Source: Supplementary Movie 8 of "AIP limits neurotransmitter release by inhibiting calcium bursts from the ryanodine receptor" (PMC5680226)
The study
The authors work on AIPR-1, the C. elegans relative of the human protein AIP, and ask what it does in neurons that signal to muscle. They also study RYR-1, the worm ryanodine receptor, a channel that releases calcium from the endoplasmic reticulum.

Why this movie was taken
It is one of four matched calcium recordings (wild type, aipr-1 RNAi, ryr-1 RNAi, and both together). This one is aipr-1 RNAi, with the knockdown limited to A-type motor neurons. Acetylcholine motor neurons of the ventral nerve cord express GCaMP6f (green, brighter when calcium rises). The young adult worm is glued down and not stimulated; the segment filmed is anterior to the vulva. Top: fluorescence image, with a display scale from 0 to 16383. Bottom: green intensity trace against time, on an axis from 0 to 2 min. The method gives 16 frames per second for 2 min; the movie file has fewer frames. Scale bar 2 µm.

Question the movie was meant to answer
What does calcium do over time in a motor neuron when aipr-1 is knocked down, and how does this compare with the other genotypes?

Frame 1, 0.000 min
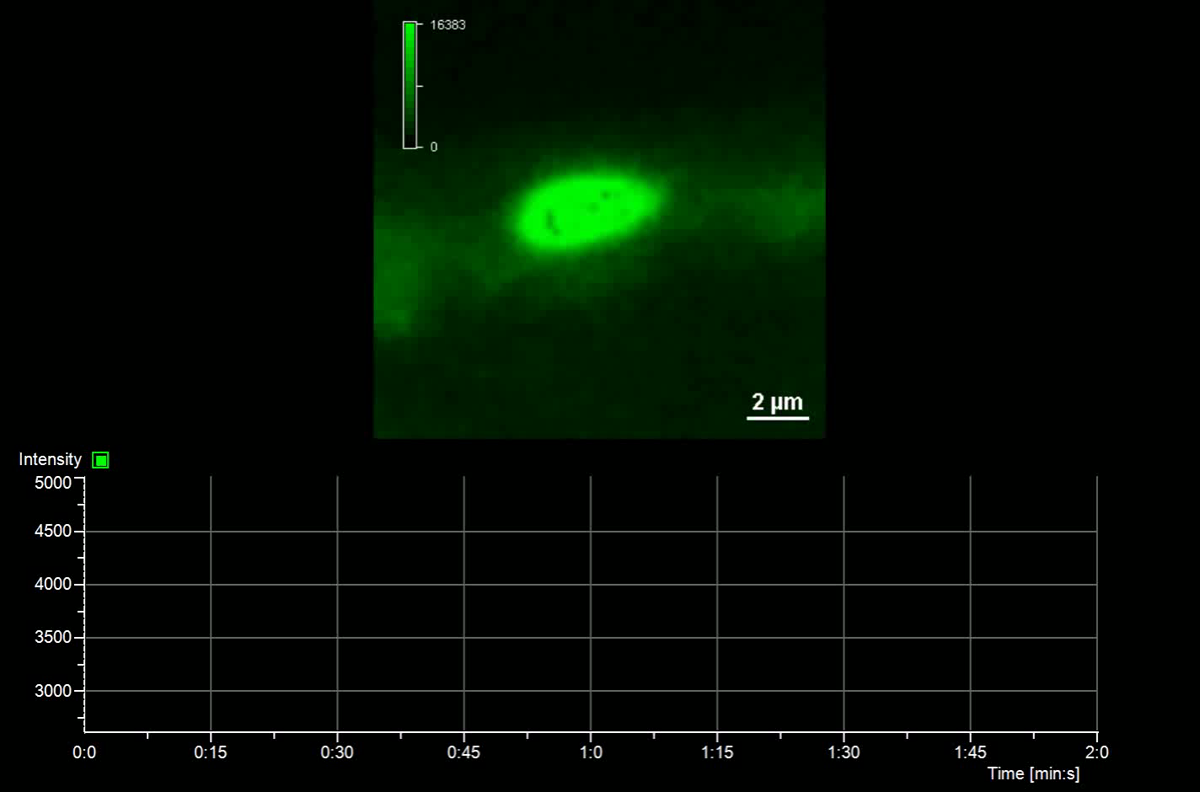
The cell at the centre is an acetylcholine motor neuron of the ventral nerve cord, probably an A-type neuron seen at its cell body, since the signal fills a compact oval about 5 µm long. In worms, A-type neurons take input from command interneurons and excite body-wall muscle, mainly to drive backward movement. Depolarization opens voltage-gated calcium channels; ryanodine receptors such as RYR-1 can add calcium from the endoplasmic reticulum, and pumps then return calcium to the store or expel it. Calcium at the terminals triggers acetylcholine release, so excess store release could over-drive the muscle.

Here the A-type neurons have reduced AIPR-1. If AIPR-1 normally restrains RYR-1, its loss should give more or larger calcium rises, and removing RYR-1 as well should abolish them. The worm is unstimulated, so any transients would reflect ongoing circuit input or the neuron's own activity.

At this first moment GCaMP6f is bright throughout the cell body, while the cord on either side is much dimmer. That shows strong reporter expression, but one frame cannot separate abundant GCaMP6f from high resting calcium, and near-saturated display could hide differences within the cell. The trace is still empty, so no baseline or transient is established yet.

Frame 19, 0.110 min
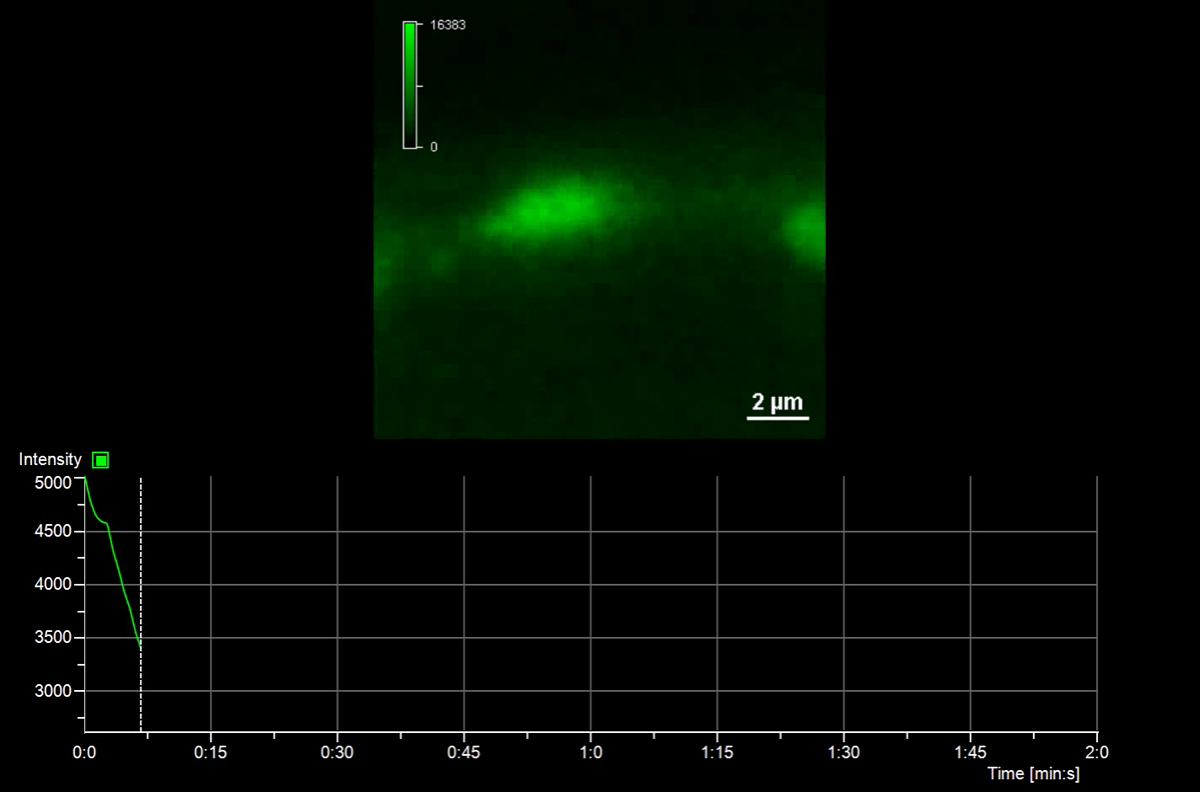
The neuron's calcium is probably falling from a level that was already high when recording began, as pumps return it to the endoplasmic reticulum or expel it faster than channels admit it. GCaMP6f intensity drops from about 5000 to 3400 in under 7 s, pausing near 4550 at about 2 to 3 s before falling more steeply. GCaMP6f itself usually decays in about a second or less, so a fall this long suggests sustained entry or release fading out, rather than one brief spike. If so, part of the initial brightness was calcium, not just reporter abundance.

Focus is the main alternative, because the cell body's edges blur as it dims. The neighbouring cell brightens meanwhile, which argues against uniform bleaching but fits either its own calcium rise or a focal shift. In the last step the cord slides lengthwise, bringing another cell into view, so the worm is still moving under the glue. No rise has been captured yet, so AIPR-1's effect cannot be judged.

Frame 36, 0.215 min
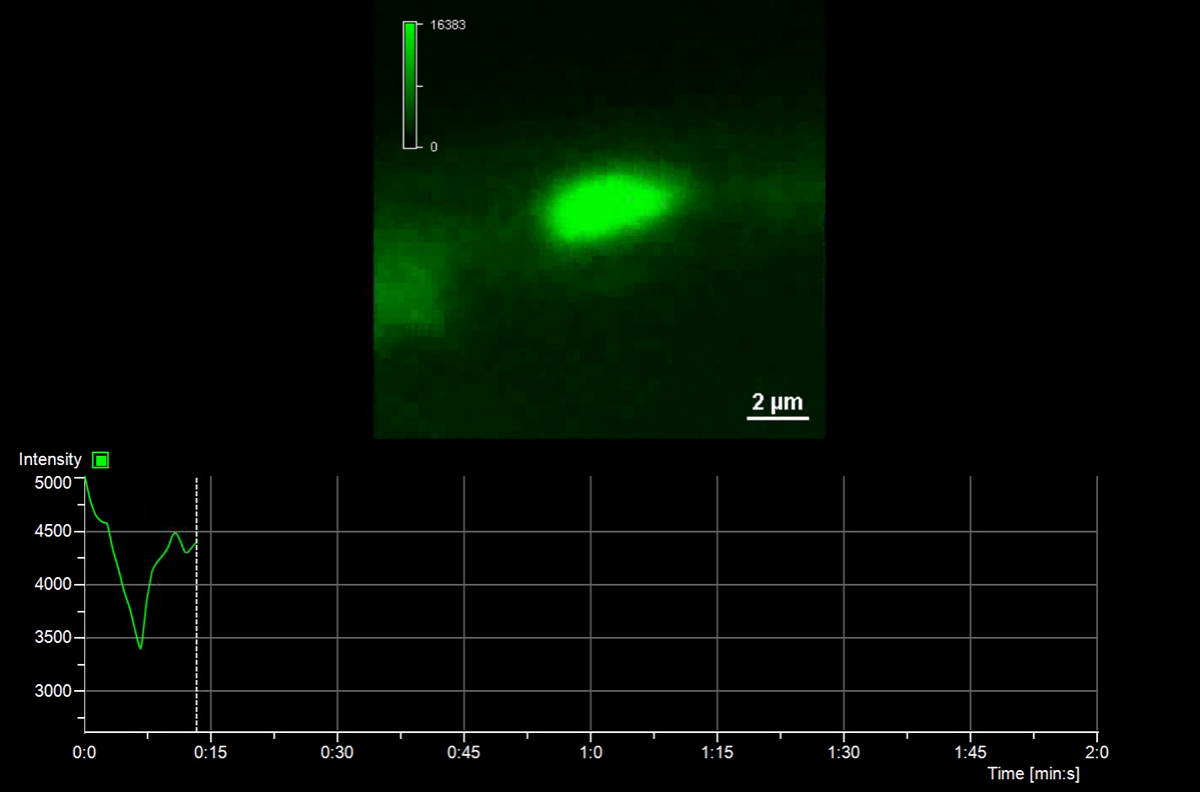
The neuron's calcium probably rises again, giving the first candidate transient of the recording. GCaMP6f climbs from about 3400 to 4150 in roughly 1.5 s, then more slowly to about 4480 near 10.7 s, and holds around 4300 to 4400 after a small dip. Brightening across the whole cell body fits voltage-gated channels opening on renewed depolarization, with release through RYR-1 possibly prolonging it; a plateau lasting seconds outlasts the reporter's own decay, so entry or release would have to continue or repeat.

Focus remains a serious alternative, since the cell's edges sharpen as it brightens and the signal stays below its starting level. Sliding alone does not explain the steep step, because the cell barely moves then. Later the cord slides back and forth, probably as body-wall muscle contracts, and the small dip near 12 s coincides with one reversal, so it may not be calcium. One rise cannot yet show an effect of AIPR-1 loss.

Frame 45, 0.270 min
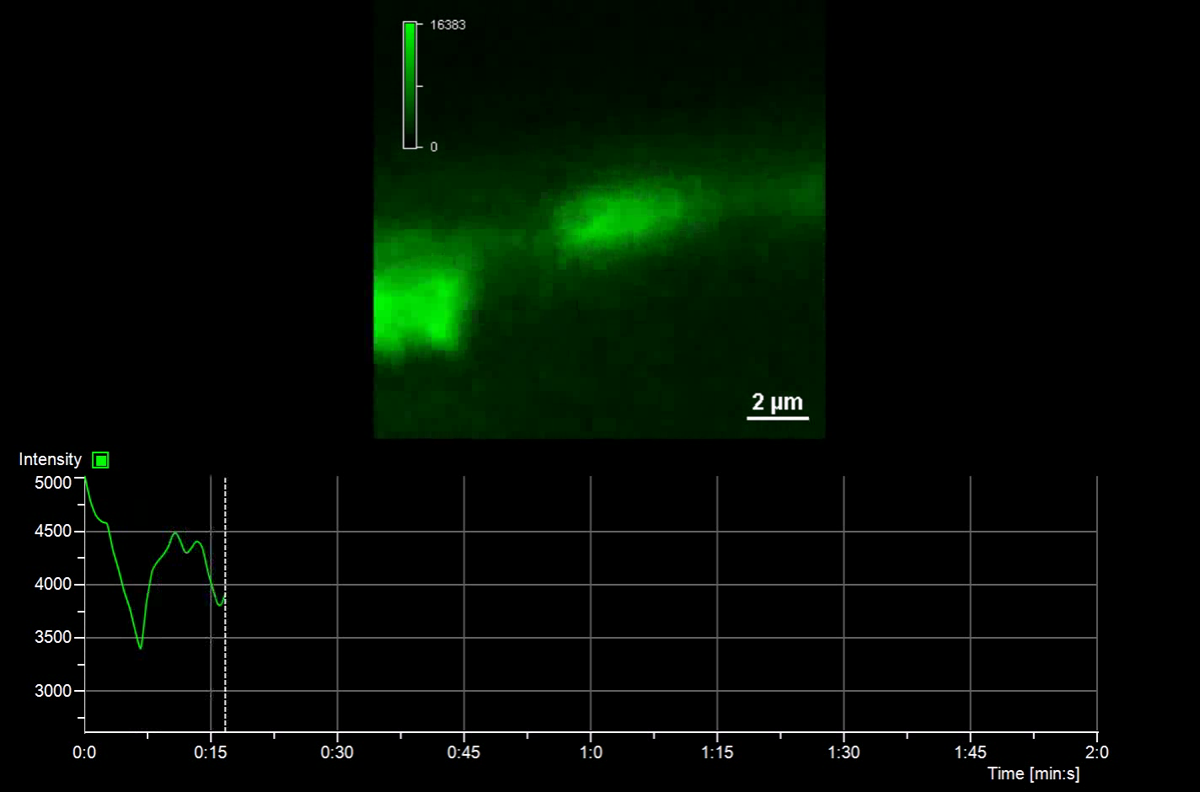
The neuron's calcium probably falls again as entry or release wanes and pumps clear it, ending the plateau after about 6 s. Its GCaMP6f dims steadily across the whole cell body, while the trace drops from about 4400 to 3800 between roughly 13.5 and 16 s. The neighbouring cell brightens over the same seconds, most steeply at the end, repeating the opposite changes seen in the first decline.

One possibility is that the two cells belong to different motor classes: in other work, A- and B-type neurons are preferentially active during backward and forward movement, respectively. A tilting cord is at least as likely, because the neighbour's edges sharpen as the central cell fades and the cord slides back and forth.

The final uptick to about 3900 should not be read as recovery, since the neuron itself looks dimmest then. Earlier notes took the trace as this cell's signal, but it may also include surrounding tissue or the neighbour. AIPR-1's role remains unresolved.

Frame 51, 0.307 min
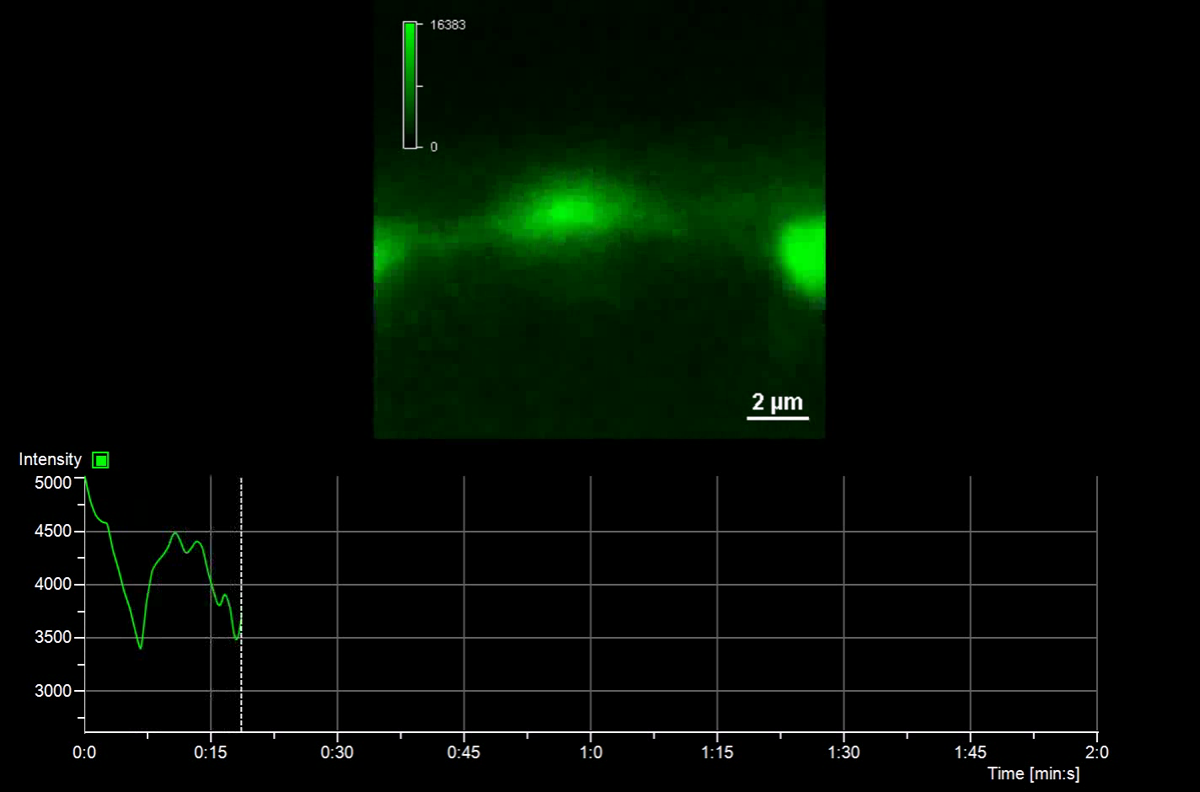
The neuron's calcium probably keeps falling and then begins a second rise. GCaMP6f fades through the cell body as the trace drops from about 3900 to 3480 near 18 s, close to the first trough of 3400. That may mark a floor where clearance balances entry, with the two troughs about 11 s apart. The brief uptick to 3900 reversed within a second; it came while the very bright neighbour behind reached into the measured area, supporting the earlier caution.

In the last step, well under a second, the cell's core brightens and the trace turns up to about 3600. Voltage-gated entry, perhaps amplified by RYR-1, could act that fast. But the cord simultaneously straightens and slides about 1 µm, probably as body-wall muscle contracts. Excitation and contraction should coincide in this circuit, but so would a focal shift caused by movement, so the timing cannot separate them.

A different cell enters ahead, on the side opposite that neighbour. The slide carries it in, yet it is clearly brighter than when this side last came into view near 7 to 9 s, so its own calcium may also have risen, unless the tilting cord brought it into better focus. Whether AIPR-1 loss alters these fluctuations remains open.

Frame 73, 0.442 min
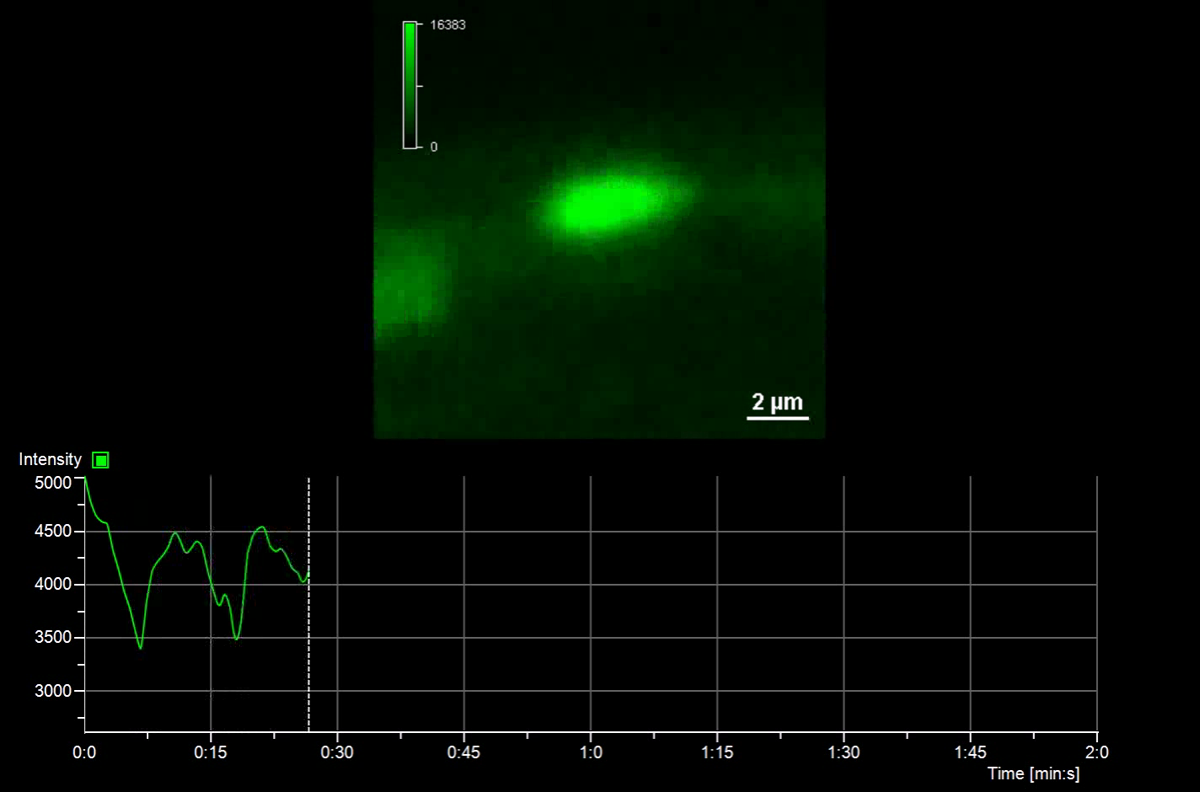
The neuron's calcium probably completes a second rise and begins to fall, making slow, repeated activity in the unstimulated animal more plausible. GCaMP6f brightens across the cell body as the trace jumps from about 3480 to 4300 in roughly 1.5 s and peaks near 4540 at 21 s, about 10 s after the first peak. It then slips to about 4020 by 26 s, with a shoulder near 23 s. A fast rise and slower decay fit a burst of voltage-gated entry, possibly with RYR-1 release, followed by waning influx and pumping. In other work, A-type neurons can generate calcium oscillations themselves [PMC5780044], but circuit input could equally pace these.

The rise again coincides with sharpening edges, so focus may contribute. The decline is more convincing: the cell stays fairly sharp and returns to nearly the same place, though its core sits at the display ceiling, so the fall shows mainly at the cell's margins and in the trace.

The neighbour ahead is also at the ceiling from about 18 to 20 s, until a slide of nearly 1 µm carries it out of view; its edge is still bright near 25 s. Both cells may therefore have been active together, or a shared focal change brightened both. Two rises without the matched genotypes cannot be assigned to AIPR-1 loss.

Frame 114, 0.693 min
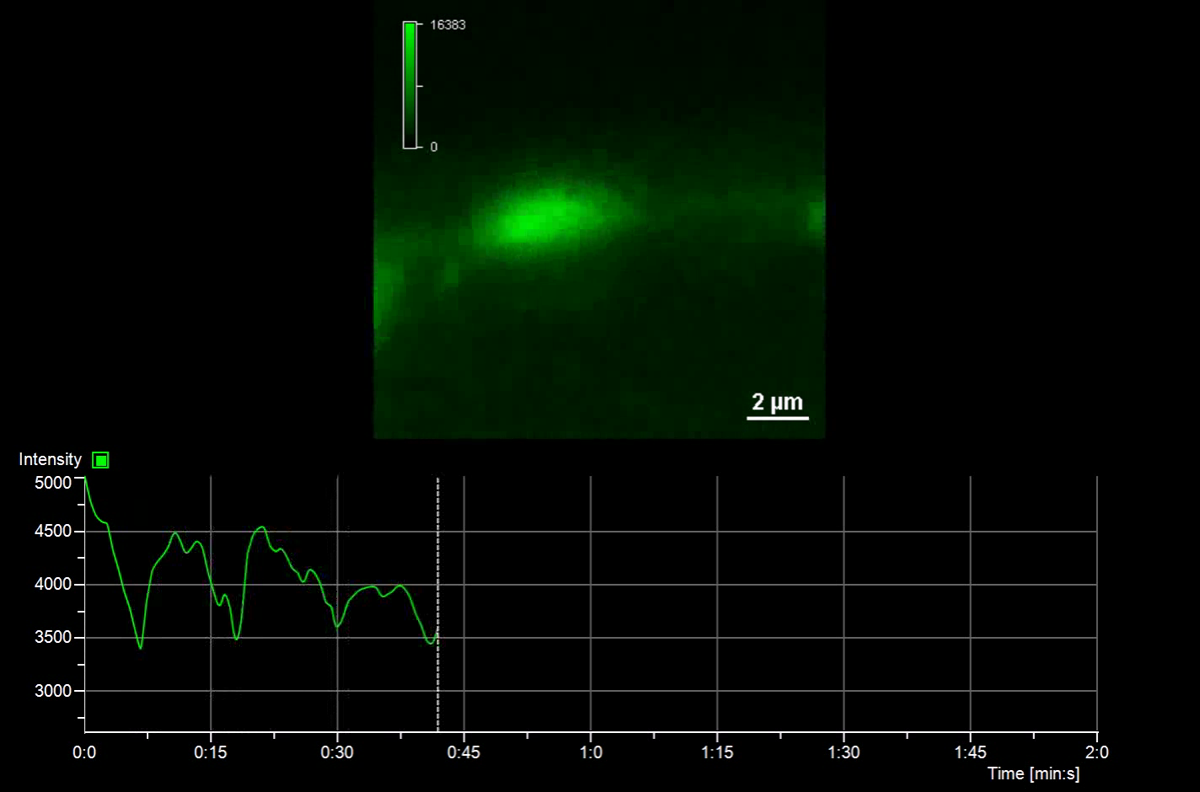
The neuron's calcium probably goes through a third, weaker cycle, so its slow activity now looks rhythmic. GCaMP6f falls to about 3600 at 30 s, recovers over about 4 s to a plateau near 3980, then drops to 3440 at 41 s. The four troughs are 11 to 12 s apart. That fits rhythmic circuit drive; an intrinsic oscillator is possible, but in other work glued worms showed only sporadic A-type activity, and a cycle near 50 s once premotor input was removed [PMC5780044].

This rise is slower and smaller than the last. It starts as the cord slides about 1 µm, yet the cell keeps brightening from about 31 to 33 s while the cord stays within a fraction of a micrometre, so sliding does not explain all of it. Bleaching alone would lower the troughs too, yet the cell's own low points are about equal so far, so weaker voltage-gated entry or less store release is plausible.

Movement could share the rhythm. The cord slides as both declines develop, and the neighbour behind brightens as this cell fades, as in the earlier declines. By the end, the cord has slid back to nearly its plateau position while the cell is still dimmer, so lengthwise sliding alone cannot explain the loss; focus remains possible. The final uptick is too small to call a fourth rise, and AIPR-1's contribution remains untested without the matched recordings.

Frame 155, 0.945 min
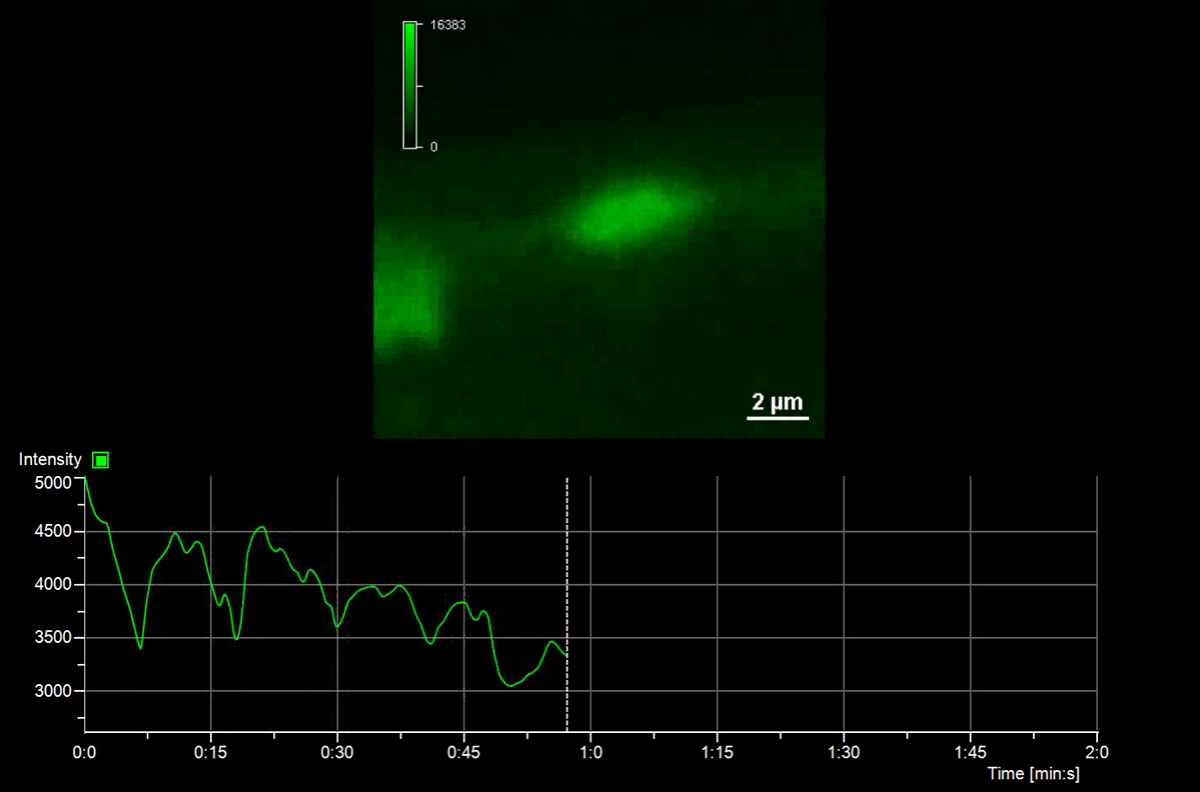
The neuron's calcium probably completes a fourth rise, drops sharply, then recovers only partly. The small uptick I discounted earlier did become a rise: GCaMP6f climbs to about 3840 at 45 s, falls from 3750 to 3050 within about 3 s, then creeps to 3460 near 55 s before slipping again. Waning voltage-gated entry with continued pumping could give that fall, but it coincides with the cord sliding back and the cell's edges blurring, so movement probably contributes.

The last trough, about 10 s after the previous one, keeps the rhythm roughly intact. It is also the lowest so far, which weakens my earlier argument against bleaching. By the end the cell is fairly sharp again yet dimmer than at its 45 s peak, so defocus alone is a poor explanation. Lower calcium or bleaching remains; the neighbour behind it is at least as bright as before, arguing against uniform bleaching unless its own calcium rose. Shrinking peaks may mean weaker drive or less store release, and AIPR-1's part still needs the matched recordings.

